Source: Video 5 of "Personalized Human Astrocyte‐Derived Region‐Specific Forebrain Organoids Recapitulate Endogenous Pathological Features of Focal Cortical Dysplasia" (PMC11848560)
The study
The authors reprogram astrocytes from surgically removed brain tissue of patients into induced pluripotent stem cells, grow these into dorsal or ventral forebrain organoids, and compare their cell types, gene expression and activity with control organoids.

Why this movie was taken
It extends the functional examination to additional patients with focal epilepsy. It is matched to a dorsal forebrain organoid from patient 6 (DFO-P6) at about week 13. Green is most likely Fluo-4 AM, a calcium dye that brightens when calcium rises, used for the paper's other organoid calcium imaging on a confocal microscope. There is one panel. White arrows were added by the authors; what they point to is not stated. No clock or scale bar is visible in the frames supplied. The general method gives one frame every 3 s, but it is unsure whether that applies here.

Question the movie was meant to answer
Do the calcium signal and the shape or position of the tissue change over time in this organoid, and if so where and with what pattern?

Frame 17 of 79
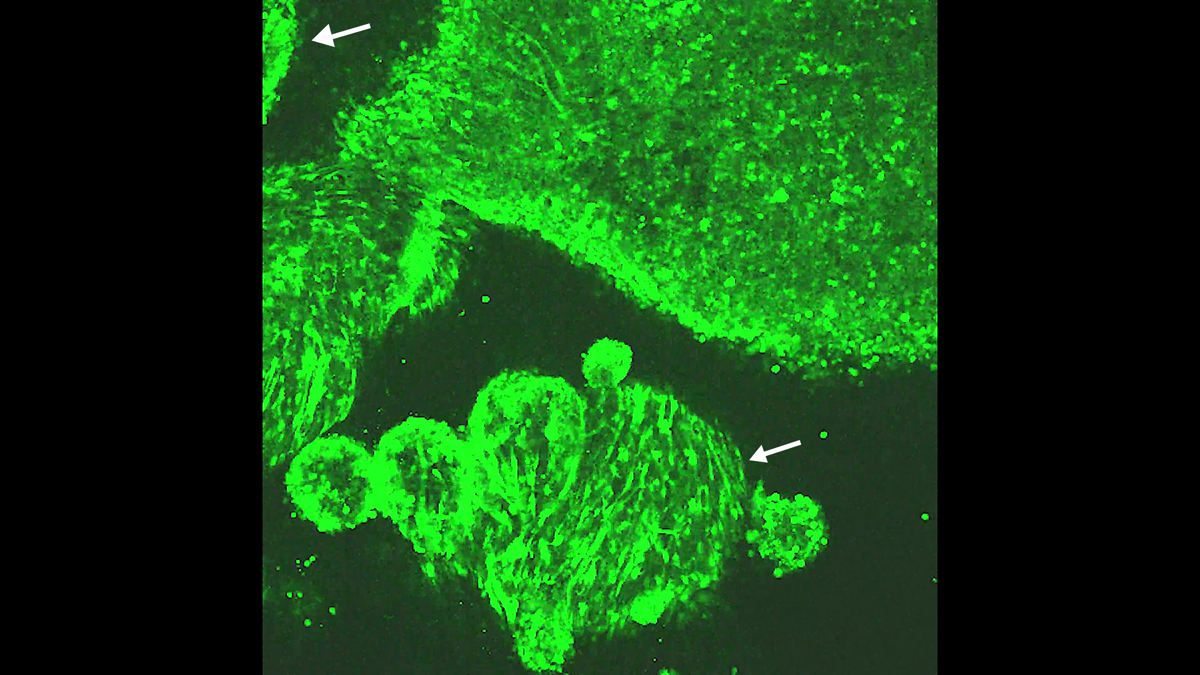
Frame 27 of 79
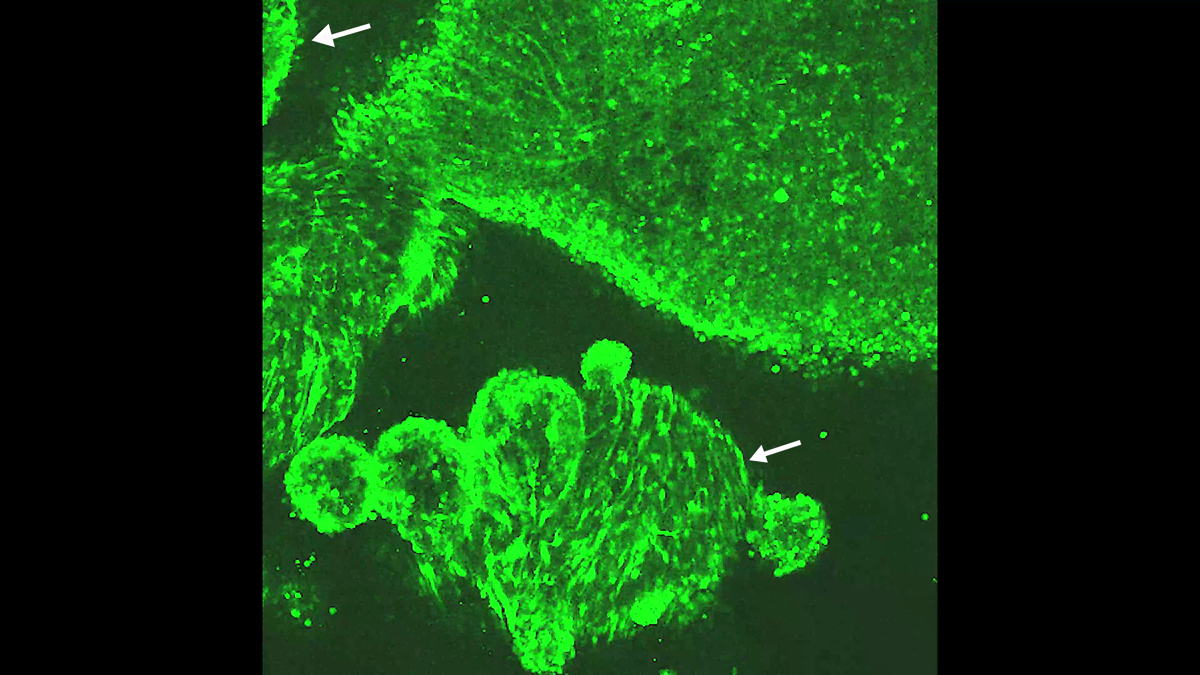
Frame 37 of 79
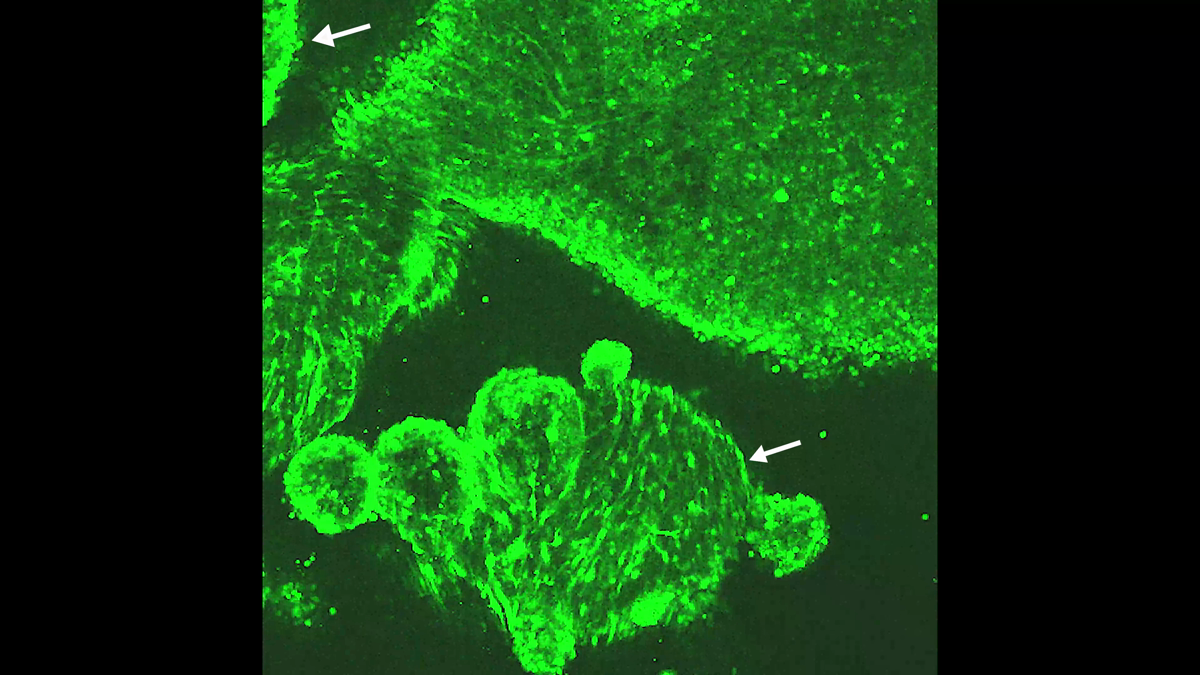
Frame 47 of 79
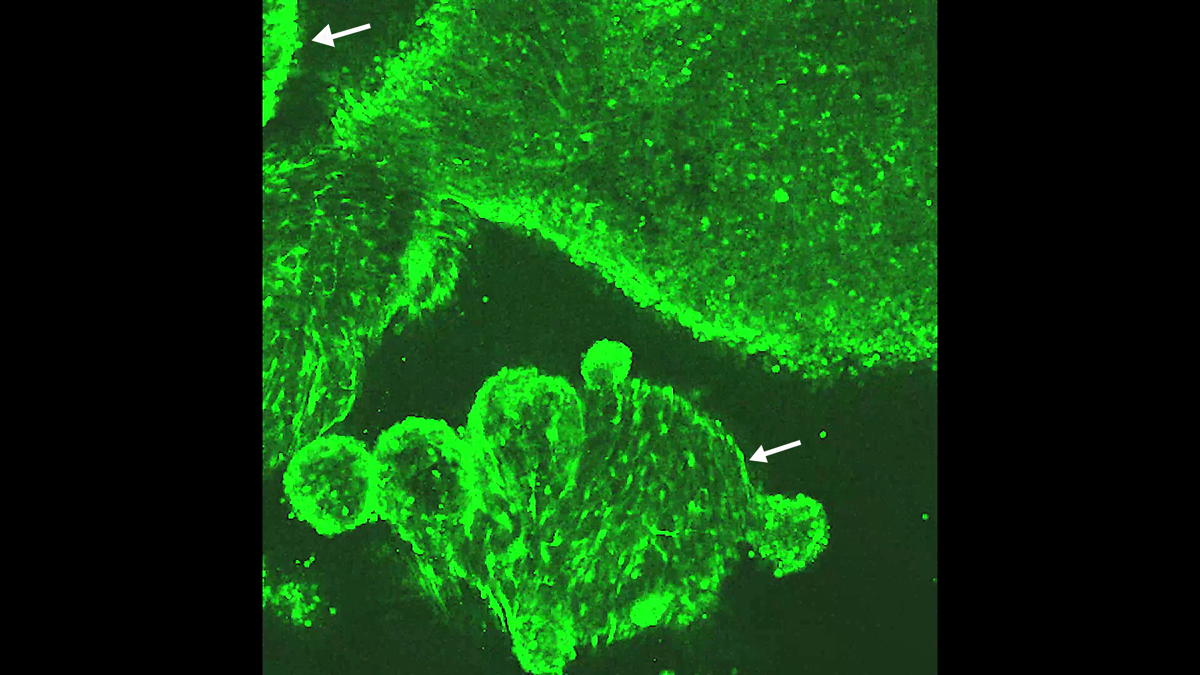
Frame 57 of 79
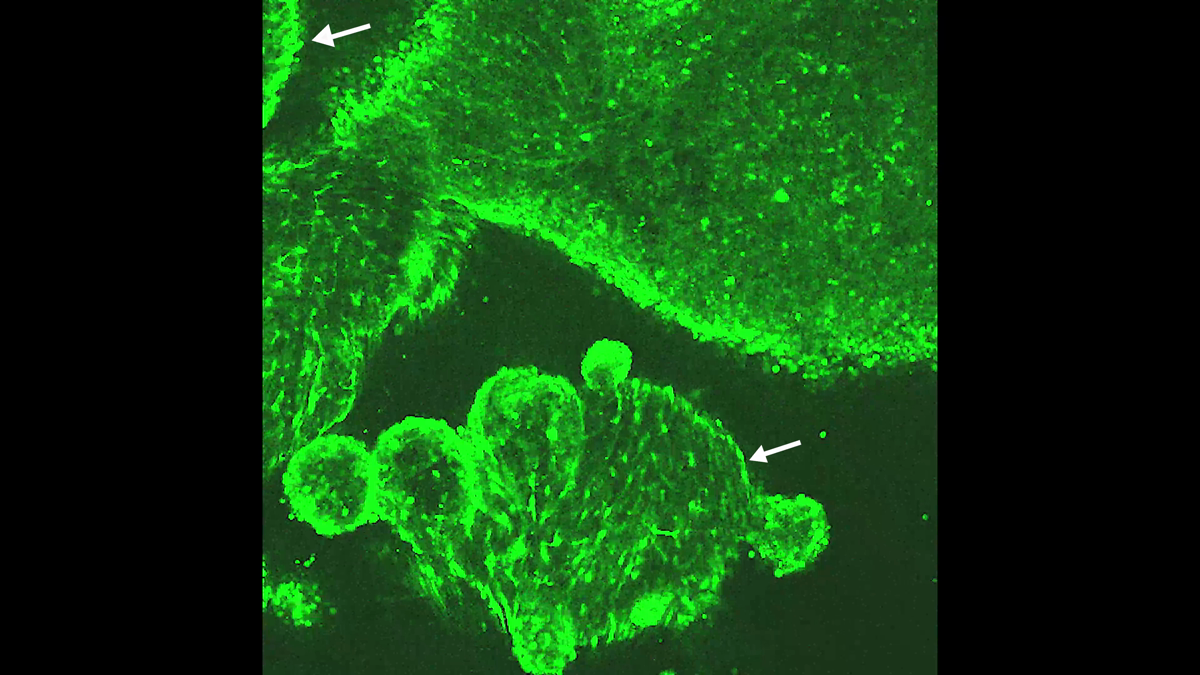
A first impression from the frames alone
Two abrupt, partly reversible tissue jerks share one geometry and are opposed across the gap. The notes record that at frames 17 and 60 the lobe strands and small bud jump toward the main body while the margin and bridge jump toward the lobe. Each jump takes one frame, recoils over a few frames and leaves a small residual offset. Brain organoid tissue is not expected to twitch. Rapid onset with decelerating recovery is what contractile cells pulling on viscoelastic tissue would produce, so off-target smooth, skeletal or cardiac-like muscle, or contractile mesenchyme, is a possible source. No common calcium rise appears in the strands that move, so any motor may lie outside the plane. That is inference; an outside jolt with the same compliance pattern could look the same.

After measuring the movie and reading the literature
Brain organoid twitches twice, closing a gap
Two parts of one patient-derived brain organoid jerk toward each other twice, 43 frames apart, and then partly spring back; the authors already describe contractions in this organoid and call them rhythmic, but this movie holds only two isolated events and their cause was not tested.

The cause of this movement was not tested: no drug, marker, bead or volumetric data exist for it, and the one source figure of it (S10C) was unavailable. What can be checked is the motion itself, in one organoid.

The movie shows a forebrain organoid grown from patient 6, with a side lobe facing the main body across a narrow gap. At frames 17 and 60, 2 of 78 frame steps, the two sides jump toward each other. The bud and lobe strands move about 1.5-3 px while the facing margin moves about 3 px the other way and the bridge moves into the gap. The gap closes by 4.18 and 3.85 px, against an ordinary step of 0.064 px sd, then reopens by about half. Part of the displacement remains. The two fields are similar, correlation 0.79. The first reader's observation holds, though some lobe patches peak a frame late or barely recoil.

Camera or stage movement explains it poorly. Deep tissue, the lower lobe and the printed arrow hold still, and four specks hold still at 17. At 60, however, two of the four moved, 1.2 and about 0.6 px, so local flow cannot be dismissed. Background also brightened slightly at both events. Codec steps at 22, 41 and 62 add pixel change but little motion.

The best account, at about 65%, is a short contraction of tissue connecting the two sides, followed by elastic recoil. The whole lobe does not brighten; edge patches do, by about 8-17%, yet summed edge signal barely changes. Flashes in the neighbouring sphere coincide with a jerk in 1 of 3 cases, and those in the upper-left arrowed tissue in 0 of 2. There is no sharp centre of pull.

Four confocal panels from control and patient organoids show no such step, though none has this lobe-and-gap shape; the beating-organoid calcium movie shows large repeated motion.

The claim that a twitch is unexpected here falls away on reading the paper, which reports rhythmic calcium activity and contractions in this organoid and cites this video. What I can add is that two events give one interval, so this clip cannot itself show rhythm. At the general rate of 3 s per frame they would be about 129 s apart, far slower than the patient 2 and 5 traces, but this file's interval is unverified.

Contracting neuromuscular organoids and gut organoids are known. A non-cardiac motor remains possible, at about 15%, and untested.

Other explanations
1. Outside jolt or flow pulse shaking compliant parts, about 18%. For: both events share a field, and two of four specks moved at 60. Against: specks barely moved at 17, motion is opposed across the gap, mean field is only about 0.2 px, and deep tissue kept position and correlation.

2. Passive slip or release of stored tension, about 12%. For: the gap creeps closed by 1.96 px between the events (sum 21-59), an offset remains, and two strand patches barely recoil after 60. Against: a simple release would relax monotonically; the bud-margin gap overshoots and returns both times.

3. Focus shift or display/codec artefact, about 5%. For: a background rise of 3-5 grey levels at both events. Against: codec steps at 22, 41 and 62 raise pixel difference without comparable tile motion; interior strands also translate, and deep body tissue does not move.

4. Regular cardiac beating undersampled at 3 s (a variant of the best explanation, not a separate share). Beats at the paper's plotted rates (about 0.7-0.9 Hz, my reading of Fig. 5E,G) should be caught in many frames, not in 2 of 78 steps. If the real interval were a few tenths of a second, slow beating with a 43-frame period would remain possible.

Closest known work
Nearest: PMC11848560 (source, opened): same organoid and movie; reports contractions and calcium, calls them rhythmic. What is left as new is small: the count (two), the displacement field opposed across the gap, the recoil and offset, and that this clip cannot itself show rhythm.

PMC8346474 (opened, passages): human sensorimotor organoids with spontaneous skeletal-muscle contractions inhibited by curare and botulinum toxin. Same: spontaneous contraction in a neural-containing organoid. Differs: muscle is identified and pharmacology done.

PMC12373395 (opened, passages): chick gut contractile organoid, median contraction intervals 13-20 s, calcium oscillation accompanying contraction. Same: slow smooth-muscle-type contraction. Differs: repeated, more frequent, calcium-linked, not brain.

PMC6177485 and PMC10634128 (search listing only, not opened): background on non-neural cells in cerebral organoids.

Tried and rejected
- A third jerk at frame 5 suggested by threshold gap width (-6.6 px): rejected by tracking (about 0.02 px).
- Calcium in the middle sphere as trigger: an elongated-cell group flashes at 5, 10-11 and 17 (pattern correlations 0.54-0.70). 1 of 3 flashes coincides with a jerk, and the jerk at 60 has none.
- Upper-left arrowed tissue as trigger: steps at 37 and 47 (171->185, 173->189); 0 of 2 come with a jerk.
- Tissue-wide calcium rhythm: one tile of 1,257, at a 9.9-frame period, clearly exceeds the shuffle range (0.33 against at most 0.27 in 20 shuffles), and one more is marginal; too weak to claim, but it does not disprove a rhythm faster than the sampling.
- Least-squares convergence fit: discarded because it ignores direction; replaced by the directed fit in a check.
- A first speck centroid measure was unstable; replaced by NCC in a check.
- First phase-correlation run failed with an error.

